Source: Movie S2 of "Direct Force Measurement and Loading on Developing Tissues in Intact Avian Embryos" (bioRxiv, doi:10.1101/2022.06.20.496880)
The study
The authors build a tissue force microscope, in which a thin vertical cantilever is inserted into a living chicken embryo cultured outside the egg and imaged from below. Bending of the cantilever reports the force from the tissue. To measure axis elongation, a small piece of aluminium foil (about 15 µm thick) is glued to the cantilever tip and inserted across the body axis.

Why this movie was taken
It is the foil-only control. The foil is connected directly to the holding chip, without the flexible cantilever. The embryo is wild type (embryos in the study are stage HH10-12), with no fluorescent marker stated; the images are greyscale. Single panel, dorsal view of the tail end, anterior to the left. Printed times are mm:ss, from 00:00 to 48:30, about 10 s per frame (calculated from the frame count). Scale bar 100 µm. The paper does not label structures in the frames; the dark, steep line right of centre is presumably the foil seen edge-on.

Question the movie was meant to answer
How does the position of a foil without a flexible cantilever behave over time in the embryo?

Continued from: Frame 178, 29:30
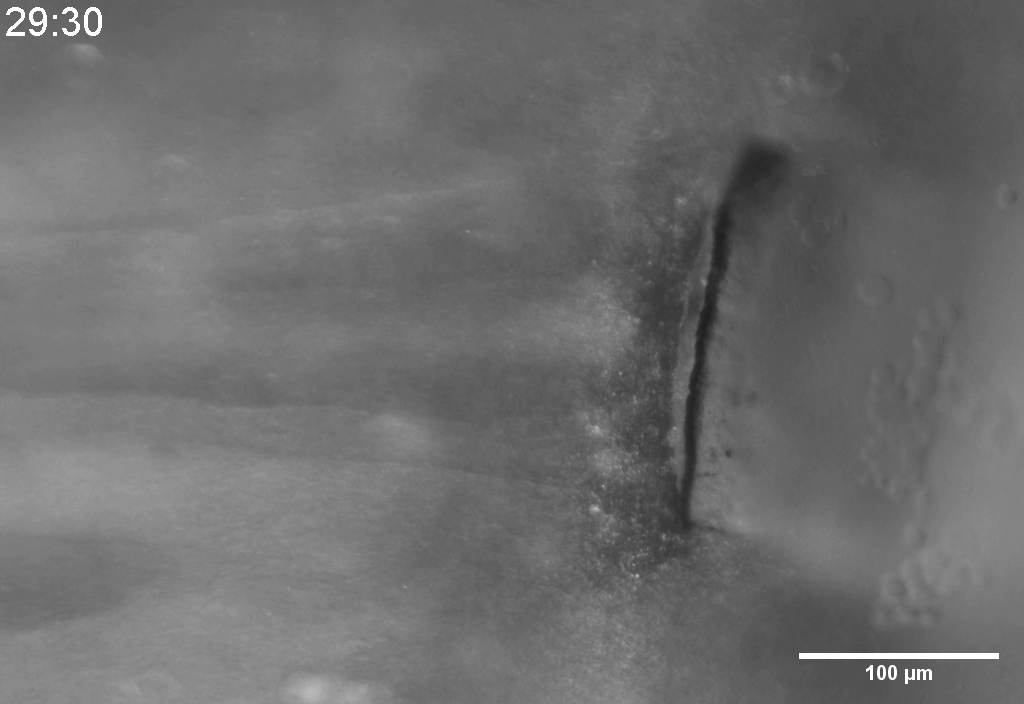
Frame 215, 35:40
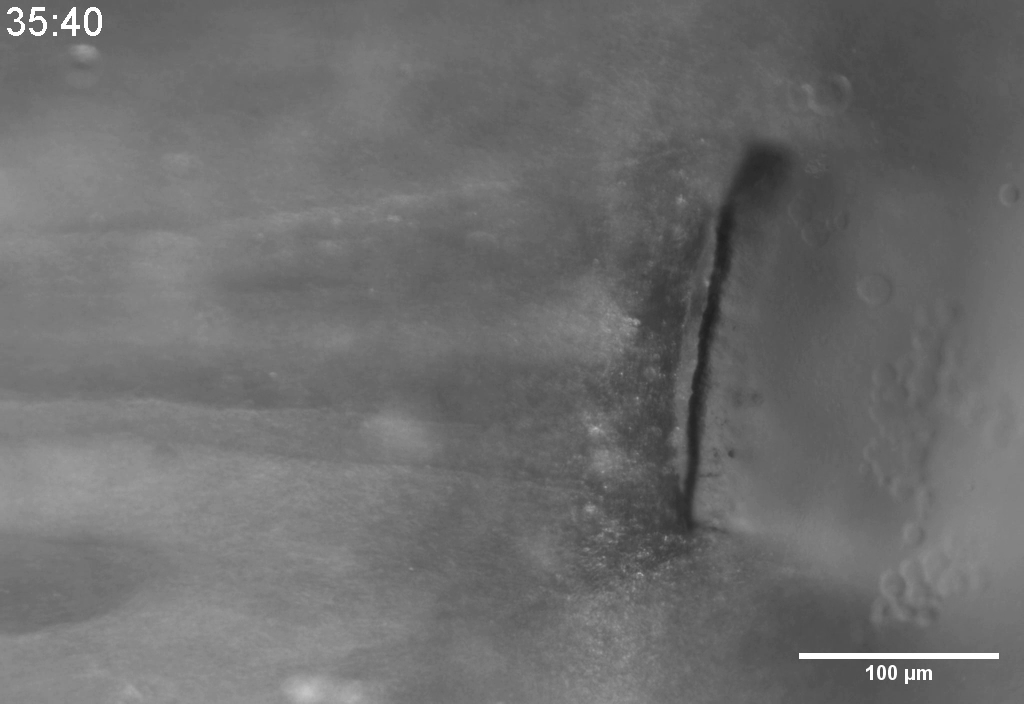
The embryo and the rigidly held foil remain almost stationary, with no visible gap or pile-up of tissue. Over six minutes the foil and the speck behind it move about 1.4 µm tailward, while the granules facing the foil follow by only about 0.5 µm. The tissue margin therefore separates from the foil by about another 1 µm. Each such step is near my error, but their consistent direction now suggests a real, slow retreat of the cut margin rather than tailward push. The tissue texture farther forward moves about 1 µm tailward with the foil, so no shortening or swing is visible.

The edge of the midline boundary appears to shift about 2-3 µm sideways anteriorly but less nearer the foil. Cells or vesicles behind the foil sharpen at the same time and the surrounding texture does not follow, so a change of depth is the likelier cause.

One rounded, probably cellular pair beyond the foil's end shifts about 10 µm, mainly sideways across the axis and mostly after 33:40, while its neighbours barely move. It is probably loosely attached and carried by fluid, though crawling cannot be excluded. It therefore says little about elongation, and the mount still shows no sustained yielding to the tissue.

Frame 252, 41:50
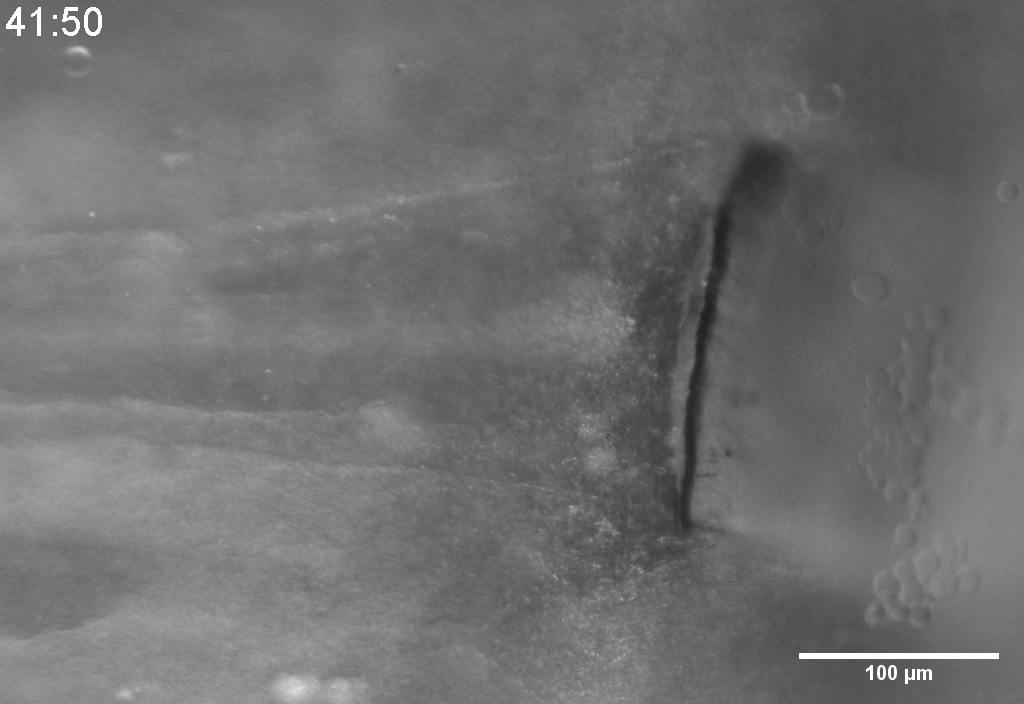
The embryo and the rigid foil shift headward together late in this interval, with no sign of sustained tissue push on the barrier. For about five minutes the foil and the speck behind it hold to within about 1 µm. In the last minute the foil, speck and facing granules all step some 1-1.5 µm headward. A shared step like this probably reflects the whole preparation or the mount moving, rather than elongation or wound recoil.

Underneath the shared motion, the granules facing the foil retreat from it by about another 1 µm, mostly before that step and most clearly toward the foil's free lower end. This continues the slow separation of the cut margin.

The rounded cells behind the foil creep 1-3 µm headward relative to it, most in the cluster near one end. Loose attachment, fluid or slow tissue settling could explain this, but it is not tailward elongation.

The midline boundaries can now be traced closer to the foil, more likely through a depth change than new growth, and they show no abrupt bend or buckle. Any compression there is therefore too small to see, or is being relaxed by cell rearrangement.

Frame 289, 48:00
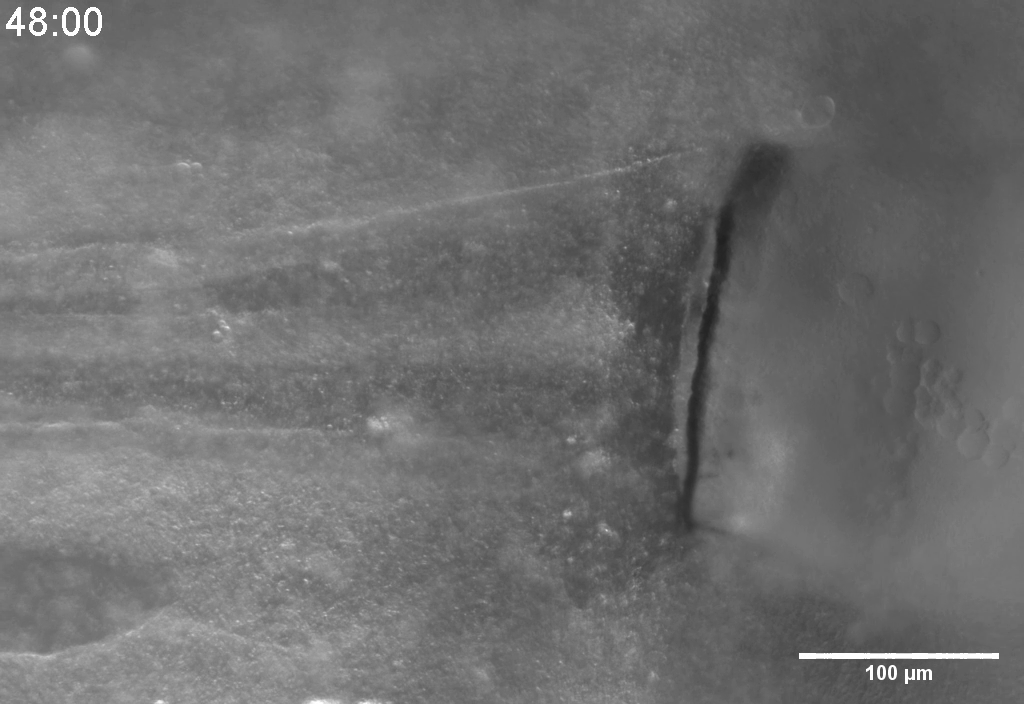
The anterior tissue now flows tailward toward the barrier, yet the foil does not give way. At 43:00 the depth in view changes within seconds: fine surface granularity and a sharp midline ridge appear in front of the foil, and a cell chain farther back sharpens. From about 44:20 this in-focus surface moves tailward at 2-3 µm/min about 300 µm ahead of the foil, roughly half that midway and almost zero beside it. By 48:00 the far tissue has gained about 9 µm tailward and 6 µm sideways, opposite to the earlier swings. The grading means the tissue is shortening by about 3% and pivoting against a pinned end. Elongation pushing on the barrier could do this, but the onset is abrupt and much faster than axis growth usually is, so whole-embryo movement is likelier.

The foil ends only about 1.3 µm tailward, and its facing granules stop retreating, with no pile-up.

Just after 43:00 the rounded pair beyond the foil's end also begins to tumble, the large cell swinging about its small partner by tens of micrometres between ten-second frames. It is loose, and probably driven by a disturbance in the fluid that may also have shifted the embryo. Behind the foil, cells drift headward, the lower cluster blurs and a pale patch brightens near 46:00; settling or depth change probably explains these.

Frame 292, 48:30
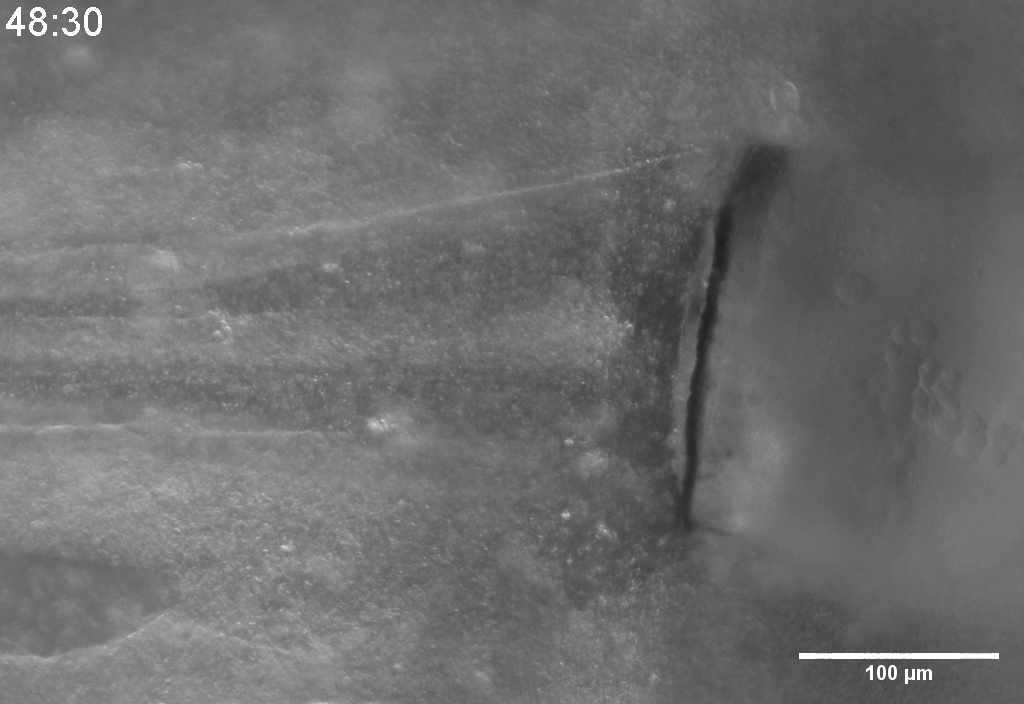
The embryo ends the movie without visibly pushing the rigid foil aside. Over these 30 seconds the foil and the granules facing it shift headward together by about 0.6 µm, with no separation, pile-up or gap. The anterior tissue creeps on by about 0.5-1 µm tailward and sideways while the margin does not, so the slow approach to a pinned end probably continues, though this is near the measurement limit.

The large cell of the pair just beyond the foil's end swings about 20 µm headward between 48:10 and 48:20, around a small partner that stays near the foil. This is one more turn of the tumbling that began soon after 43:00. Crawling or axis elongation could not carry a cell that far in ten seconds, and neighbouring tissue does not follow. The pair is therefore loosely tethered and probably turned by fluid movement or vibration.

The cell chain behind the foil slips only about 1 µm headward and softens slightly, as small drift or a depth change would produce. The control shows micrometre-scale positional wander, but does not measure the tissue's force.

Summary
In other work on avian embryos, the posterior presomitic mesoderm expands, through cell motility or matrix swelling under FGF control, and drives the axis tailward (PMC11466625). Here a foil fixed to its chip blocks that path without bending. The foil wandered by 1-2 µm over a minute or so throughout, stayed within 3 µm of its start and ended about 1 µm from it. In front of it the axis swung about its pinned end: sideways by about 20 µm and tailward by several micrometres in the first five minutes, partly back by 10:00, again from 11:00 to 15:00, then largely still. After a depth change at 43:00 the in-focus anterior surface moved about 9 µm tailward, grading to zero at the foil. Sudden focus changes at 10:20, 23:10 and 43:00 interrupt the record. Until about 30:00, fine particles slid tailward at 2-4 µm/min on a separate layer or in fluid.

The granular margin facing the foil retreated slowly from it, by about 0.1-0.2 µm/min on average, 6-8 µm in total by tracked granules and up to about 13 µm at the bright edge in places. It stopped retreating during the final tailward movement.

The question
The foil without a flexible cantilever stays in place, with short wander and no sustained tailward displacement. Relative to 00:00 it lies about 3 µm tailward at 08:50, 2.6 µm at 17:10, 2 µm at 35:40 and 1.2 µm at 48:30; after the first six minutes its trend is under 1 µm per hour, slightly headward. In the companion movie with a flexible cantilever, the foil moved about 8 µm tailward in the first 48 minutes and about 20 µm in seven hours, though I did not separate embryo drift there. Much of the wander here is shared with the tissue, even 200 µm away, so it is probably vibration of the whole preparation rather than tissue push. The movie answers the positional question clearly for one embryo over 48 minutes. It cannot show the tissue's force, since a rigid mount could hide a real push.

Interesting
First, the anterior tissue moves up to 2-4 µm/min toward a foil that does not yield, with speed falling steadily to zero at the barrier. In the companion movie, tissue in front of the foil advanced only about 0.3 µm/min, so these bouts are probably sway, settling or handling rather than elongation. The shortening of a few per cent is real in the final bout, when the surface is in focus, and less certain earlier. Labelled nuclei tracked in three dimensions, with marks fixed to the dish, would separate these causes.

Second, the cut margin slowly retreats from the foil. Tissue under tension may recoil, a wound margin may contract, or damaged cells may disperse. I am fairly sure of the retreat and unsure of its cause. Membrane-labelled cells imaged in depth, with and without myosin inhibition, would test this.

Third, a pair of rounded cells beyond the foil's end is steady for most of the movie and then tumbles from just after 43:00 to the end, the large one swinging about the small one by 20 µm or more within ten seconds. The timing, together with the focus change and the tissue movement that follows, suggests a disturbance in the fluid. These cells and the clusters behind the foil may be loose blood or yolk-rich cells released by insertion. Their identity is a guess. Blood or endoderm markers, and an uncut embryo, would test it.

